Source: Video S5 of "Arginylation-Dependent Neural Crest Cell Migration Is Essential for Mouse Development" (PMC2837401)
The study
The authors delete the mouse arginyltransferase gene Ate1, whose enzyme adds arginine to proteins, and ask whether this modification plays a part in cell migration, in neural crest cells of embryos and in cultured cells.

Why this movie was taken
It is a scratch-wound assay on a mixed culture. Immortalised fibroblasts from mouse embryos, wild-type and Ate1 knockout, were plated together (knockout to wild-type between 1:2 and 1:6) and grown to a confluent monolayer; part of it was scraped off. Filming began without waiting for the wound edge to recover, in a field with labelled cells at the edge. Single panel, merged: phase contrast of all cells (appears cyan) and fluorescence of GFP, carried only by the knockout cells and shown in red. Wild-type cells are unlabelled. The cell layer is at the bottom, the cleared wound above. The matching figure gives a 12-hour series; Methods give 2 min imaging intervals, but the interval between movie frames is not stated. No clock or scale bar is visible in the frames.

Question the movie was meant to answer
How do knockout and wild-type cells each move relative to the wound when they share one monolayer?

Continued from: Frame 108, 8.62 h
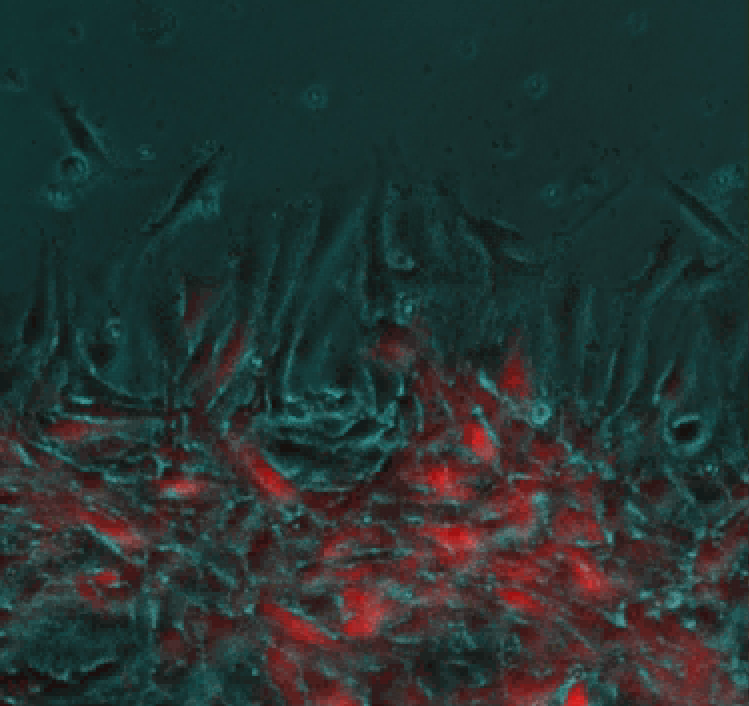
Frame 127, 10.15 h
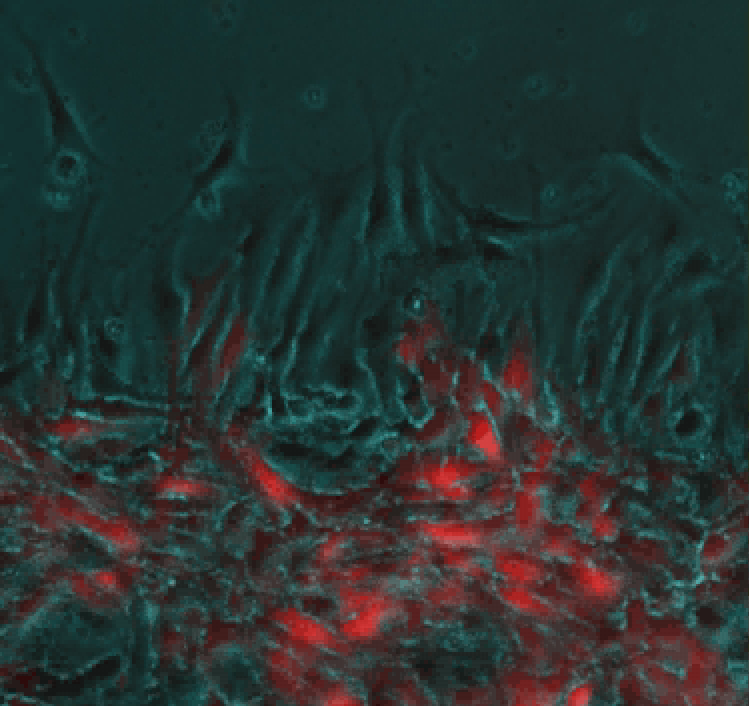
The unlabelled front cells go back from reshaping to migrating, and actin assembly is probably driving long leading processes that the bodies then follow. The far-end leader stretches its tip forward by about 9.3 h and widens at its rear. Its follower and a spindle on the opposite flank move their bodies forward, the latter becoming three-pointed, and slender processes ahead of the middle group reach well into the wound. An image refresh near 9.7 h exaggerates the suddenness. The middle cell regains a long concave edge, suggesting renewed tension between its adhesions.

Knockout cells again change shape or angle more than place. The upright and slender cells edge forward slightly, and one behind turns from oblique to upright, but the brightest bodies stay put. The folded GFP-free patch also lags, though its side begins to loosen, so local packing still matters.

A cell deep in the layer rounds up from about 8.8 h and stays round until about 9.5 h, with GFP filling its interior, so it is probably a knockout cell, although glow from bright neighbours could contribute. The timing fits mitosis, but after the refresh its outline is lost and no daughters can be resolved.

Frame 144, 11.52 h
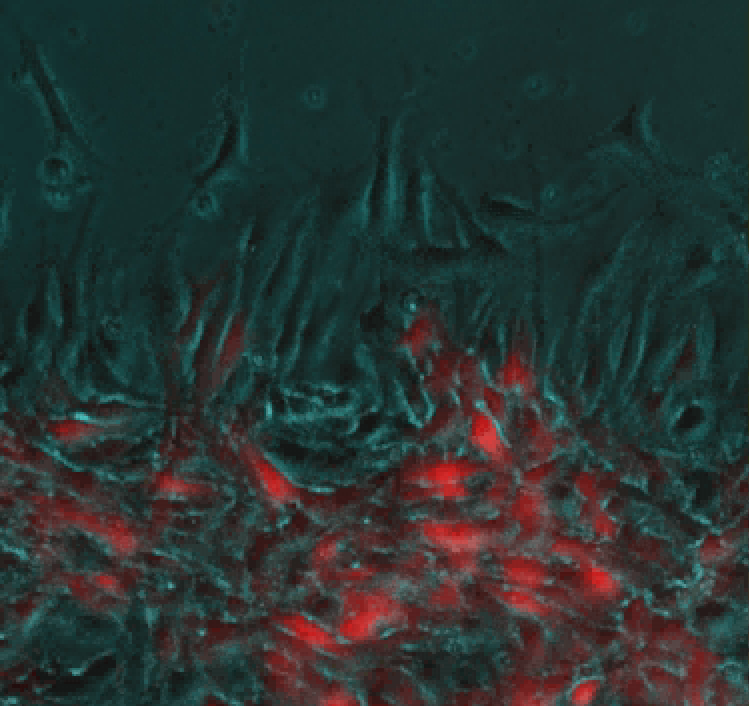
The unlabelled leaders complete another crawling step, their bodies following processes sent out earlier. On the flank opposite the far-end leader, the three-pointed cell carries its dark body into the wound, where it shows as a triangle with concave sides; any thinner process ahead of it is too faint to follow here. The far-end leader's body lengthens along its leading process, and its follower gains a little ground behind a thin, extended tip. Myosin contraction is probably pulling each body toward its forward adhesions as rear ones release, although an abrupt image update near 10.7 h makes these shifts look sudden. Ahead of the middle knockout cells, the long concave cell draws its mass into a small dark body but keeps its thin curved arm, so it probably still holds tension between separated adhesions.

Knockout cells hardly translocate. The most forward one in the middle group becomes more compact and edges ahead, while the upright, slender and brightest cells stay put. The folded GFP-free patch also remains stuck. The gap thus still fits weaker translocation without Ate1, with local packing also contributing.

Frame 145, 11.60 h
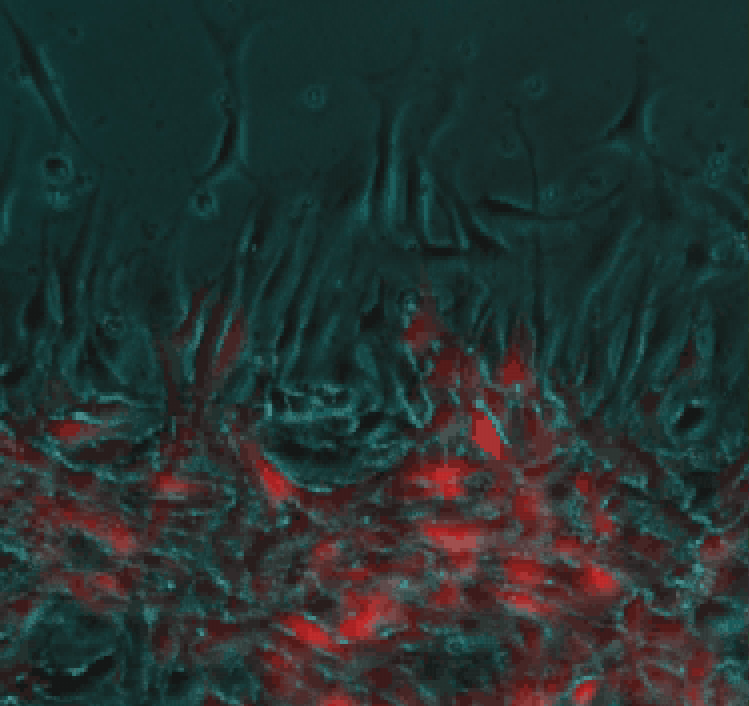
The leading unlabelled fibroblasts turn out to be reaching much further into the wound than their bodies suggested. The far-end leader's follower carries a long process that forks into a broad end, the triangular cell on the opposite flank has a thin process pointing straight ahead, and faint curved edges, probably thin lamellae, lie in front of the middle cells. All appear at once while the bodies barely move, so an image refresh is revealing growth built up earlier, not five minutes of protrusion. Actin assembly was therefore probably leading these bodies forward throughout.

Knockout cells hold their places. The most forward middle one shows a faint GFP-positive tip toward the wound, and the upright cell keeps its apex, so polarity again survives Ate1 loss. Their visible reach is far shorter than that of the unlabelled leaders, suggesting weaker protrusion as well as weaker translocation, though cells ahead may block them and weak GFP could hide thin processes.

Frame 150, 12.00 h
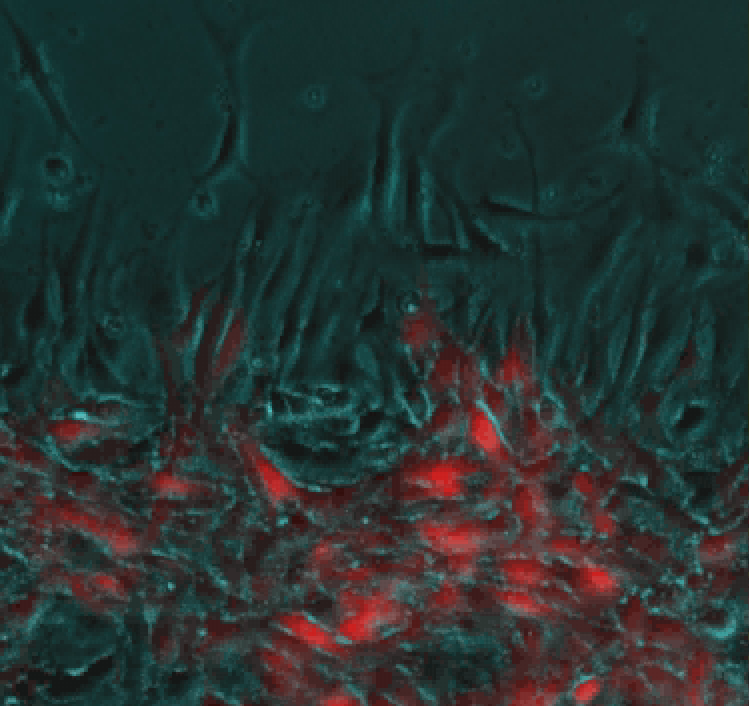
The system ends in the same unequal state: unlabelled fibroblasts hold the open ground, and knockout cells stay behind them. Only one front cell changes clearly in these 24 minutes. The triangular leader draws in one broad rear corner and narrows along its forward process, with its body edging slightly ahead by about 11.84 h. It probably released a side adhesion and let myosin pull the rear inward. The other leaders hardly move.

The upright and most forward knockout cells keep their tips toward the wound and gain almost no ground, and the brightest bodies stay fixed. Bright edges shift within the crowded layer, but no cell there clearly migrates.

Over the whole movie, knockout cells could orient, protrude with the first cohort and translocate, but the most forward ones made over four fifths of their gain by 6.85 h and then nearly stopped, while unlabelled leaders kept going. This fits poorly sustained protrusion and traction without Ate1, perhaps through unarginylated actin, which is not tested here. Unlabelled cells had also filled the space ahead by then, and the stalled GFP-free fold shows that damage and packing matter too.

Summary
Wounded fibroblasts cross bare dish by polarising, protruding with assembling actin, gripping through adhesions and pulling the body forward with myosin. These mechanisms are inferred; the movie shows shape, position and GFP. At 0 h the torn margin is a bunched ridge rich in GFP-positive knockout cells, with a few unlabelled cells already past it. It settles by about 0.7 h, then creeps forward behind a smooth, probably tense border. Individual processes show beyond that border by about 1.9 h, one of them GFP-positive by 2.4 h, and spread along most of the margin by 3.14 h. Unlabelled, presumably wild-type bodies follow from about 4 h and form a broad front by 6.85–7.9 h. By 12 h these elongated cells lie in roughly parallel ranks, with leaders far into the wound. Knockout cells at the edge also turn tips toward free space and advance: a slender pair, an upright cell and a dim middle cell. They make over four fifths of their gain by 6.85 h and then nearly stop, while unlabelled leaders continue. Knockout cells several rows back barely move. Loss of Ate1 thus seems to spare orientation and first protrusion more than sustained advance.

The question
The movie answers partly: the ordering is clear, its cause is not. At 0.00 h knockout cells crowd the edge; at 3.14 h mostly unlabelled processes lead; at 6.85, 8.62 and 12.00 h unlabelled cells occupy all the farthest ground. From about 4 h to the end, the most forward knockout bodies gain roughly a quarter to a half of the far-end leader's distance. The study's single-genotype movies agree: a wild-type layer spreads over most of its field, whereas a knockout layer barely advances for its first few hours and remains low, though some knockout cells do break away. Knockout cells therefore lag even without wild-type cells ahead of them. However, each condition is one field, the far-end leaders may have had a head start, wild-type cells outnumber knockouts in the plating, and thin knockout processes may be invisible. Injury at the scraped edge, packing or differences between cell lines could contribute. Actin is a plausible target, but in an Ate1 knockout its share cannot be separated from that of other unarginylated proteins (PMC6853978).

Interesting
1. *Front knockout cells advance, then stall after about 7 h, whereas unlabelled leaders keep crawling.* Protrusion without Ate1 may start but not be sustained, or unlabelled cells filling the space ahead may block it. The stall is clear in four tracked cells; its cause is uncertain. How far knockout cells advance follows their starting row, not their GFP brightness. Film mixed layers at lower density, add a GFP-only wild-type control, and restore Ate1.

2. *A GFP-free fold stays bunched where the clump of damaged cells sat, distinct from about 6 to 12 h.* If these are wild-type cells, local damage or tension can stall migration despite Ate1. The stall is clear; the genotype is probable. Label both genotypes, test viability, and cut the fold with a laser or inhibit myosin.

3. *A front cell without GFP divides at about 4.2–5.3 h, and its daughters quickly re-enter the migration.* Polarity may be retained or rapidly re-established from the free edge. The division is fairly certain. Other cells divide deeper in the layer, but only this one does so on open ground. Track many divisions in both genotypes with nuclear and Golgi markers, comparing the delay and direction of respreading.

